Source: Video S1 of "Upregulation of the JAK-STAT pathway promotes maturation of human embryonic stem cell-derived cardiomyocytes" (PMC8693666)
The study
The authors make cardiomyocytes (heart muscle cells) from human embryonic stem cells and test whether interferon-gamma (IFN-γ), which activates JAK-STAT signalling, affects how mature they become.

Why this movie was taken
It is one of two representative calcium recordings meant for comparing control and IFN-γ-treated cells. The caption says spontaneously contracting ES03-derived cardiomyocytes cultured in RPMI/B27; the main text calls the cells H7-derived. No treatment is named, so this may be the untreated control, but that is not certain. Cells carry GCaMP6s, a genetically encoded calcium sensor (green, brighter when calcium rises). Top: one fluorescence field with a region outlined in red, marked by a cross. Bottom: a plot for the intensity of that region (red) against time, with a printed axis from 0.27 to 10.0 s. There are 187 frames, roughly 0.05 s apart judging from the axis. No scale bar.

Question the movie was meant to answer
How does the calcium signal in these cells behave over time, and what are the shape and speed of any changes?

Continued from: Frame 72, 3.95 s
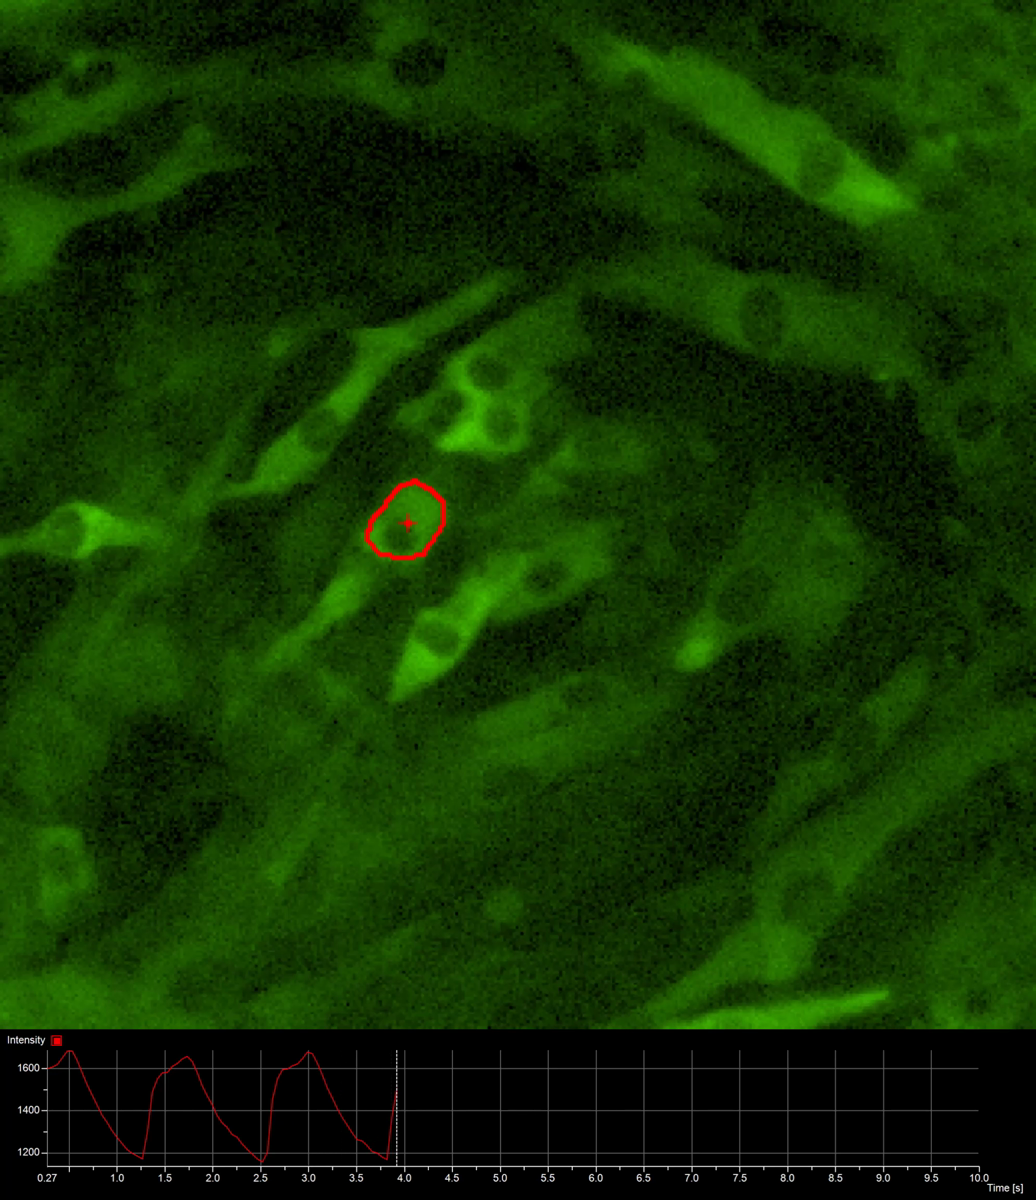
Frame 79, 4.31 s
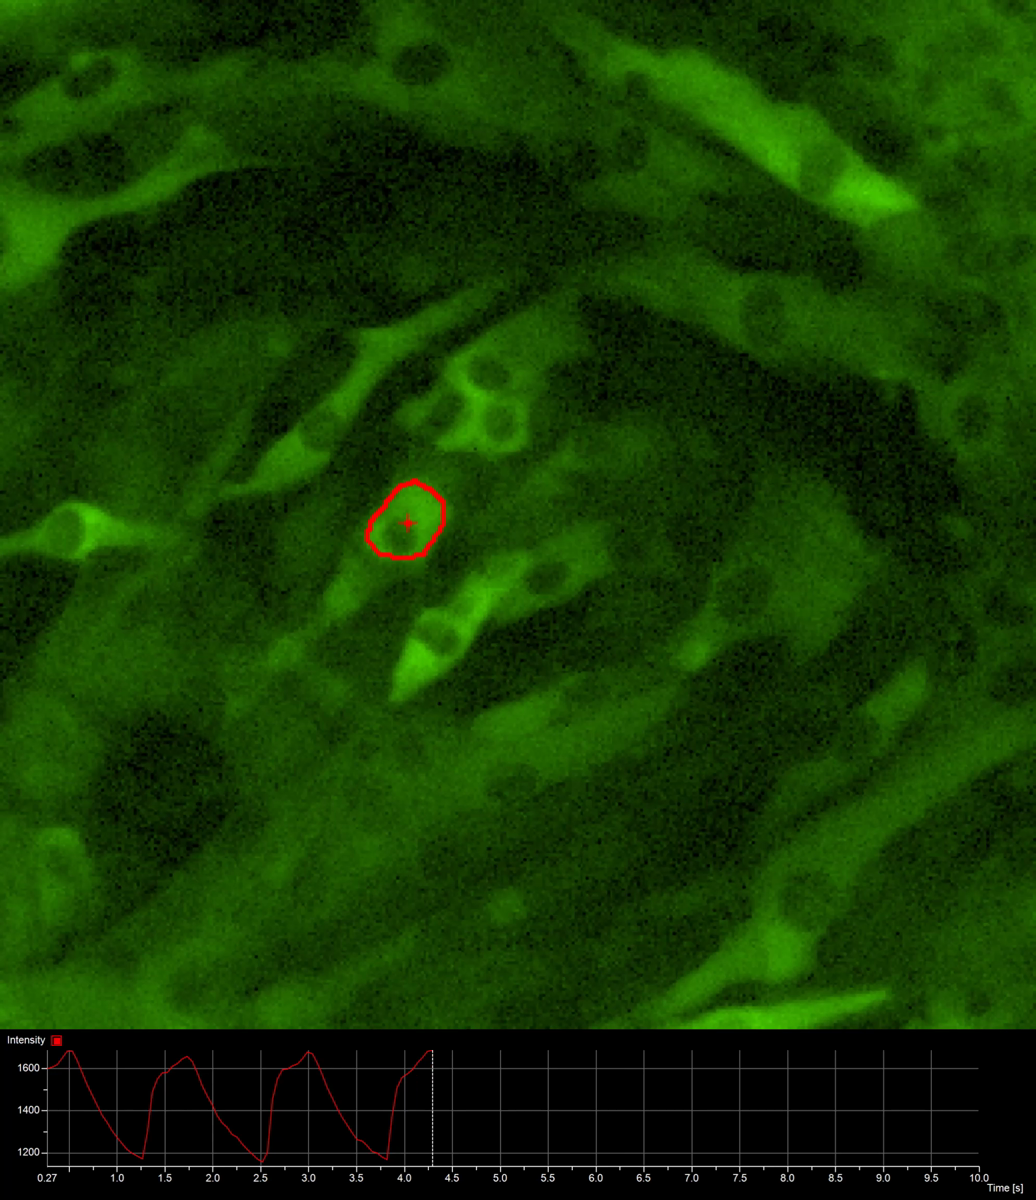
The cells crest their fourth beat, and the slow late climb returns. In the outlined region, GCaMP6s slows near 1560 at about 4.0 s, then creeps to roughly 1680 by 4.25 to 4.3 s, where it levels off. That is about 1.25 s after the previous peak and just as high, so calcium release, and presumably store refilling, repeat closely from beat to beat.

The layer divides in how it spends this phase. The large spindle-shaped cell and many flat cells climb along with the outlined one, whereas the brightest patch of the neighbouring cluster and the thin process below the region are dimmer at 4.31 s than at 3.95 s, and the narrow cell below the region merely holds its level. Inside the outline the nucleus and cytosol keep their proportions and positions, so contraction drawing in brighter cytosol cannot account for much of the creep. Longer calcium release or slower sensor filling in some cells fits better, with earlier clearance, or movement out of focus, in the others. Upstrokes are therefore nearly synchronous, but peak times and durations differ between cells.

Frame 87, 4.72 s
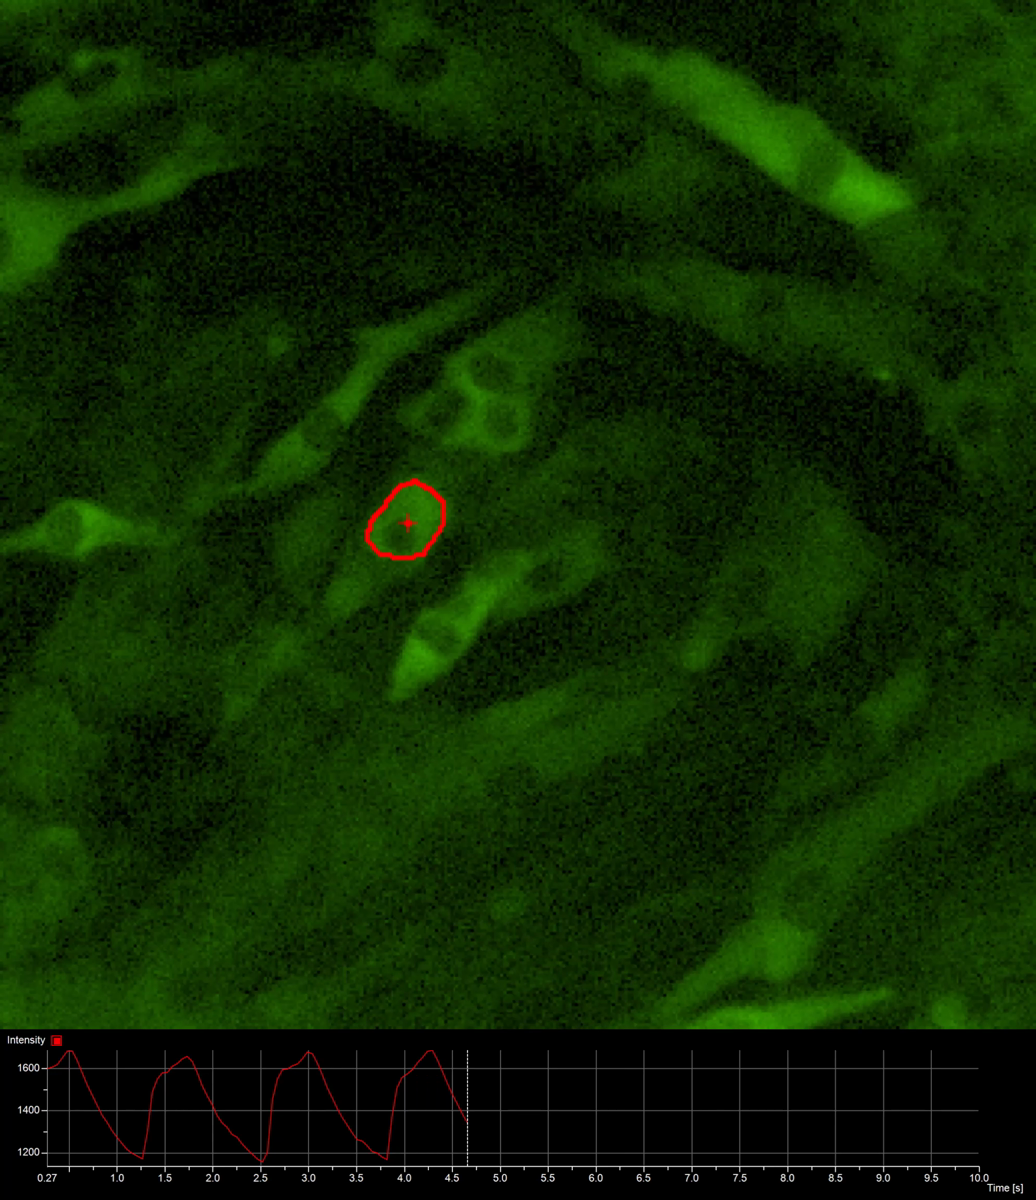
The cells are clearing the calcium of their fourth beat and are nearly two-thirds of the way down. In the outlined region, GCaMP6s turns over at about 4.3 s and falls from nearly 1690 to about 1340 by 4.65 s, reaching halfway roughly 0.3 s after the peak, much as in earlier beats. The early fall is close to linear rather than clearly exponential. SERCA working near capacity, lingering release or slow sensor unbinding could each produce that.

Cells throughout the layer dim, clearly so by 4.46 s, and their nuclei lose contrast, including that of the branched cell at the edge of the field, so falling cytosolic calcium must account for most of the drop. Some cells also shift as they dim, but only by a small fraction of a cell width, as expected of a sheet that relaxes while held in place by its neighbours. The outlined cell's nucleus scarcely moves, so its decay is mostly a sensor-filtered calcium signal, with movement a minor contributor.

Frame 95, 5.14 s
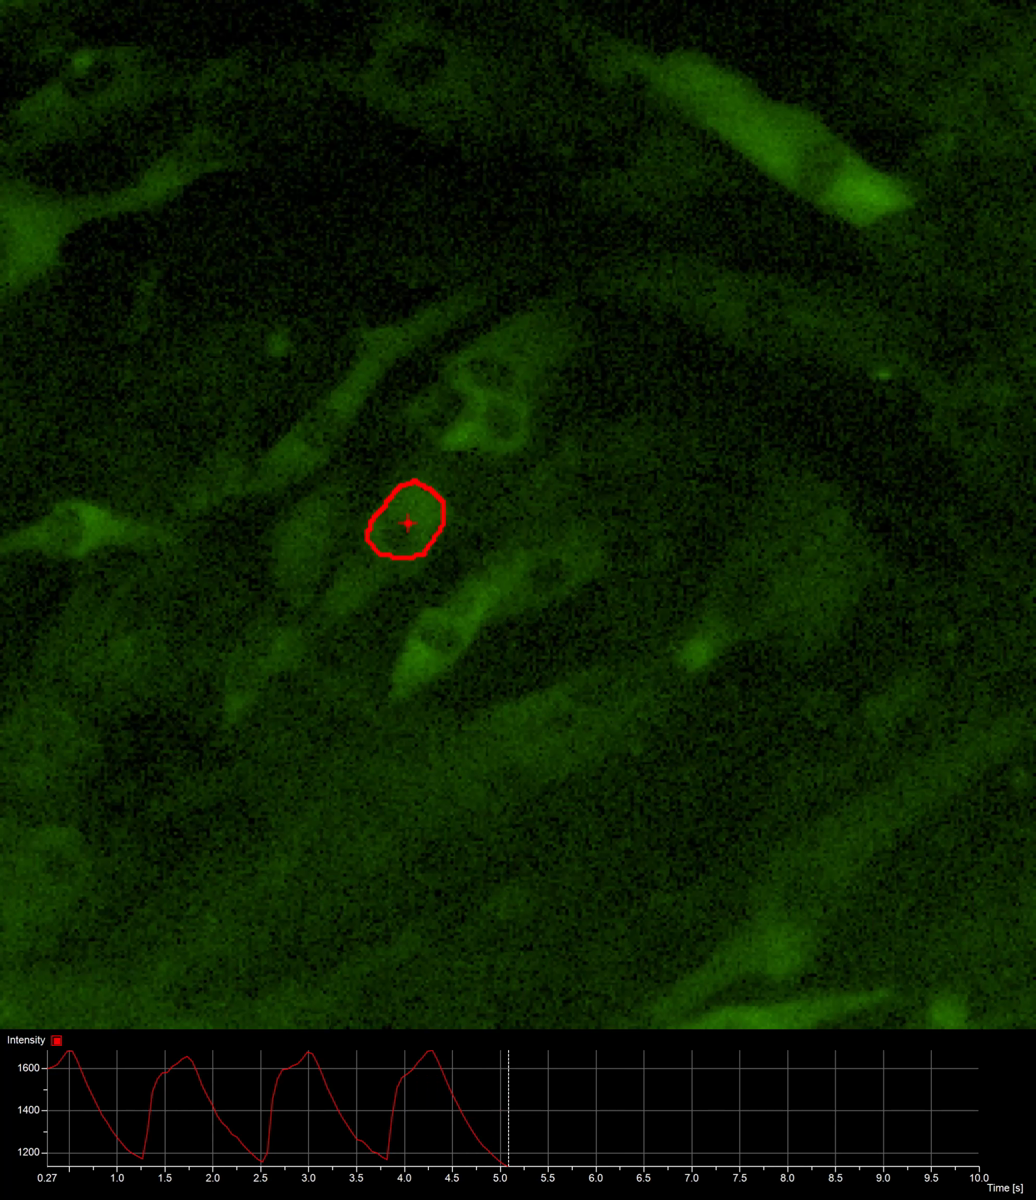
The cells empty the cytosol of their fourth calcium load and reach the deepest trough so far, with no fifth upstroke yet visible. In the outlined region, GCaMP6s falls from about 1340 to roughly 1140 by 5.08 s, some 20 to 35 units below earlier troughs. The earlier troughs, then, were probably not true rest. Slightly fuller clearance before the next beat or mild bleaching could explain the difference. At about 1.25 to 1.28 s since the last upstroke began, the next is due, so a missed or late beat cannot be claimed.

While the layer dims almost everywhere, two places release calcium early. The tip of one broad cell brightens by about a third within 0.1 s near 4.95 s, then slowly fades, and by the last frame a patch in the cluster beside the region brightens by a third in a single frame. Both jumps are too abrupt for the slow relaxation around them, and the patch's neighbouring nucleus stays nearly in place, so local store release is likelier than a change of focus. A tiny bright speck at another cell's edge only looks sharper because the cell around it dims.

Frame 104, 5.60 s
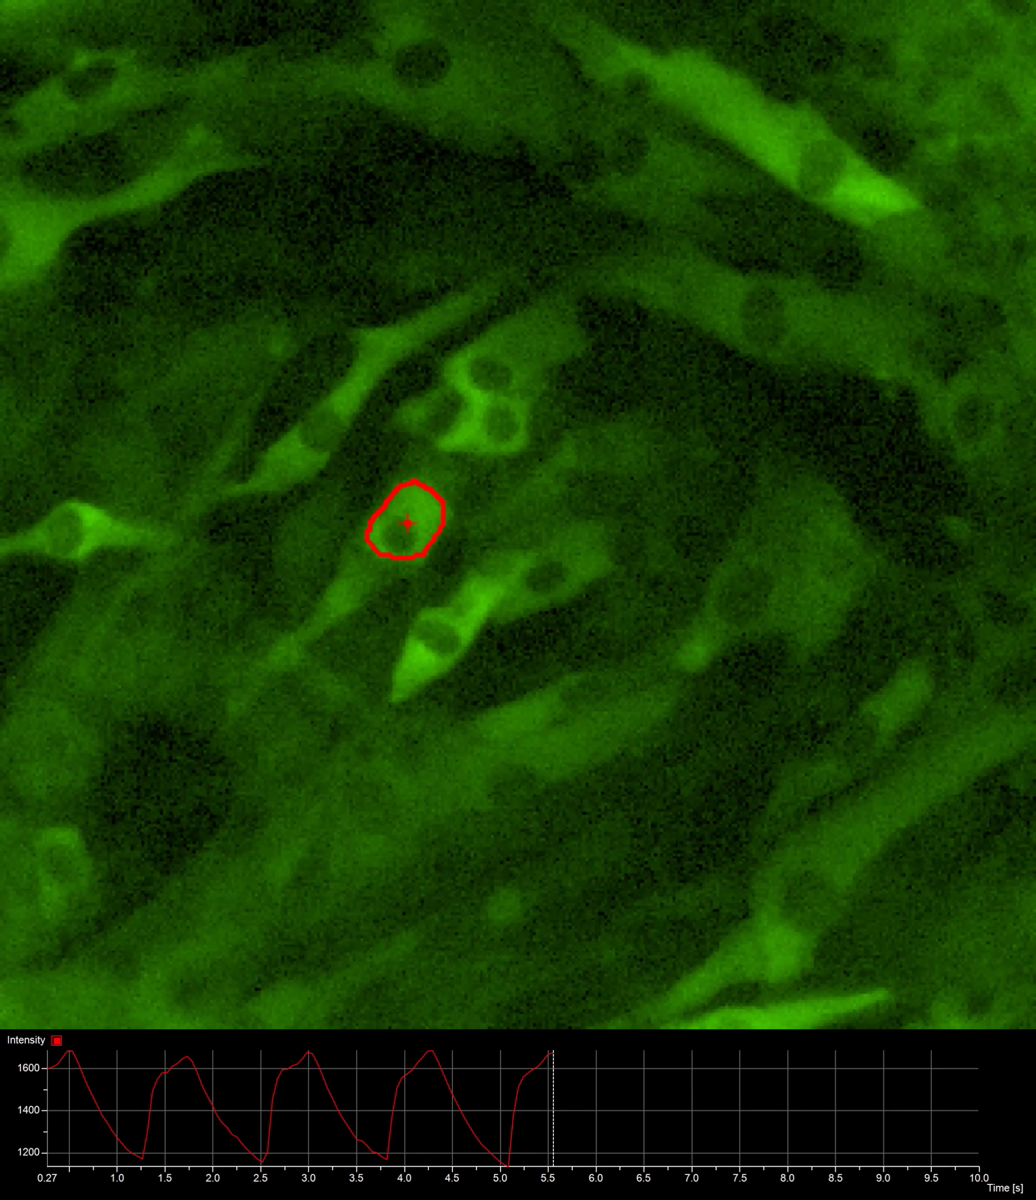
The cells fire a fifth beat on schedule, reaching their late crest without a missed or delayed beat. In the outlined region, GCaMP6s leaves the trough near 5.09 s, jumps from about 1140 to 1500 within roughly 0.1 s, slows near 1550, then creeps to about 1680 by 5.55 s. Upstrokes remain about 1.27 s apart, or 47 per minute. The unchanged crest argues against bleaching, leaving small beat-to-beat variation in clearance as the simplest reason for the deeper trough.

Even faint, flat cells across the layer brighten by 5.24 s, as expected of coupled excitation. A rounded area among them stays dark, probably a gap or a cell without sensor. After about 5.34 s the large spindle-shaped cell and many flat cells climb with the outlined one, while others hold level and the thin process dims. The two sites that brightened locally just before this beat, the broad cell's tip and the cluster patch, now reach early crests about a tenth lower than in the two preceding beats. That fits stores or release channels not fully recovered from the early release, and supports reading those brightenings as calcium release.

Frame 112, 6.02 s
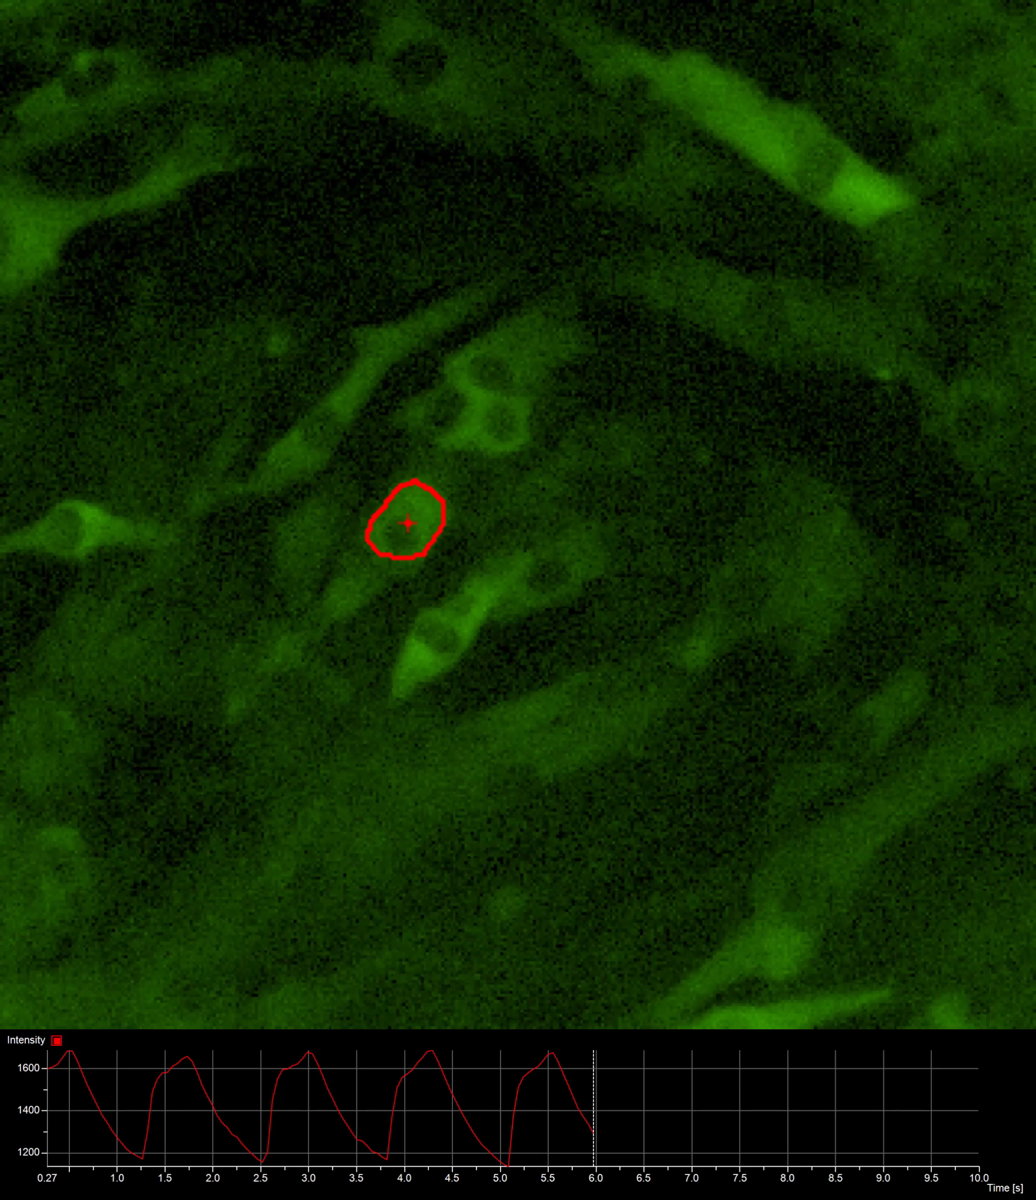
The cells are clearing the calcium of their fifth beat and are well into relaxation. In the outlined region, GCaMP6s turns over near 1675 at about 5.55 s and falls smoothly to about 1300 by 5.97 s, passing halfway roughly 0.27 s after its peak. This closely repeats the earlier declines, so the deeper trough before this beat left no obvious change in release height or removal rate. That fits a store that refills to a similar load each cycle, though the slow sensor could mask small differences.

The layer dims broadly, and the flat cells' nuclei fade as cytosolic signal falls toward the nuclear level. The rounded dark area loses contrast because its surroundings dim, consistent with a gap or a cell lacking sensor. The tiny speck at one cell's edge stands out again for the same reason: its excess over the cell stays nearly constant while the cell dims by about a third, so it is probably a calcium-insensitive deposit and reports neither release nor movement into focus.

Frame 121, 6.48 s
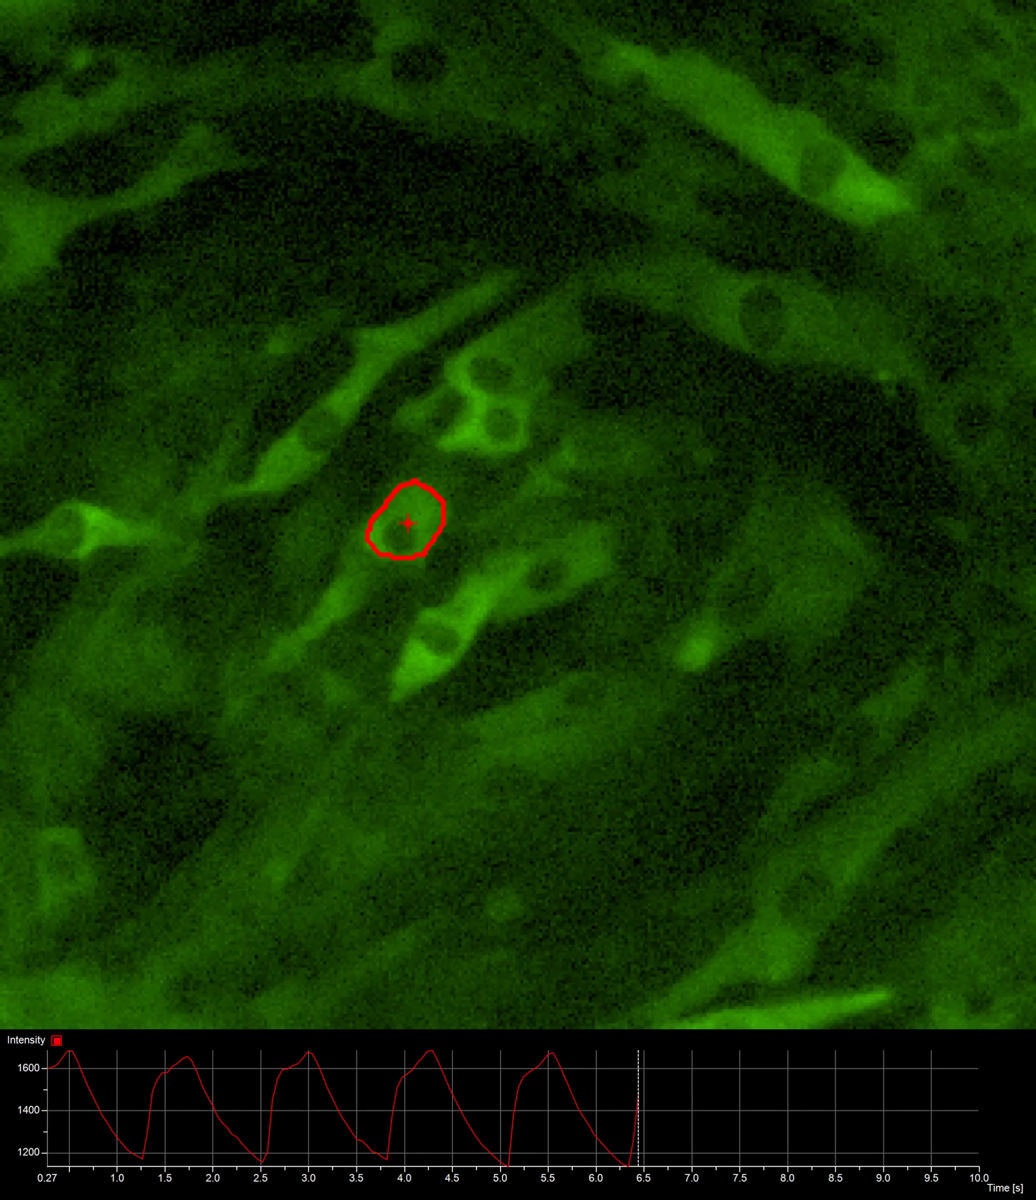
The cells finish clearing their fifth calcium load and fire a sixth beat on time, so the pacemaker still holds near 47 to 48 per minute. In the outlined region, GCaMP6s slows as it falls from about 1300 to 1140 by 6.33 s, then jumps to nearly 1500 within roughly 0.1 s. This steep phase probably combines L-type entry with triggered store release, and upstrokes remain about 1.26 s apart. The trough matches the previous deep one, so chance variation in a single beat is a weaker explanation for it.

The cluster patch again brightens ahead of the layer, by nearly 40% over about 0.1 s, while the outlined cell is still at its lowest and the nucleus beside the patch stays put. Local calcium release at a repeat site fits this best. In pacemaker cells such late diastolic releases speed depolarisation through the exchanger (PMC5612473); whether they help set the rhythm here is a guess.

The layer is still dim elsewhere at 6.38 s but bright throughout by 6.48 s, with nuclei reappearing even in flat cells, as expected when coupled cells fire almost together. The large spindle-shaped cell has again gained less so far.

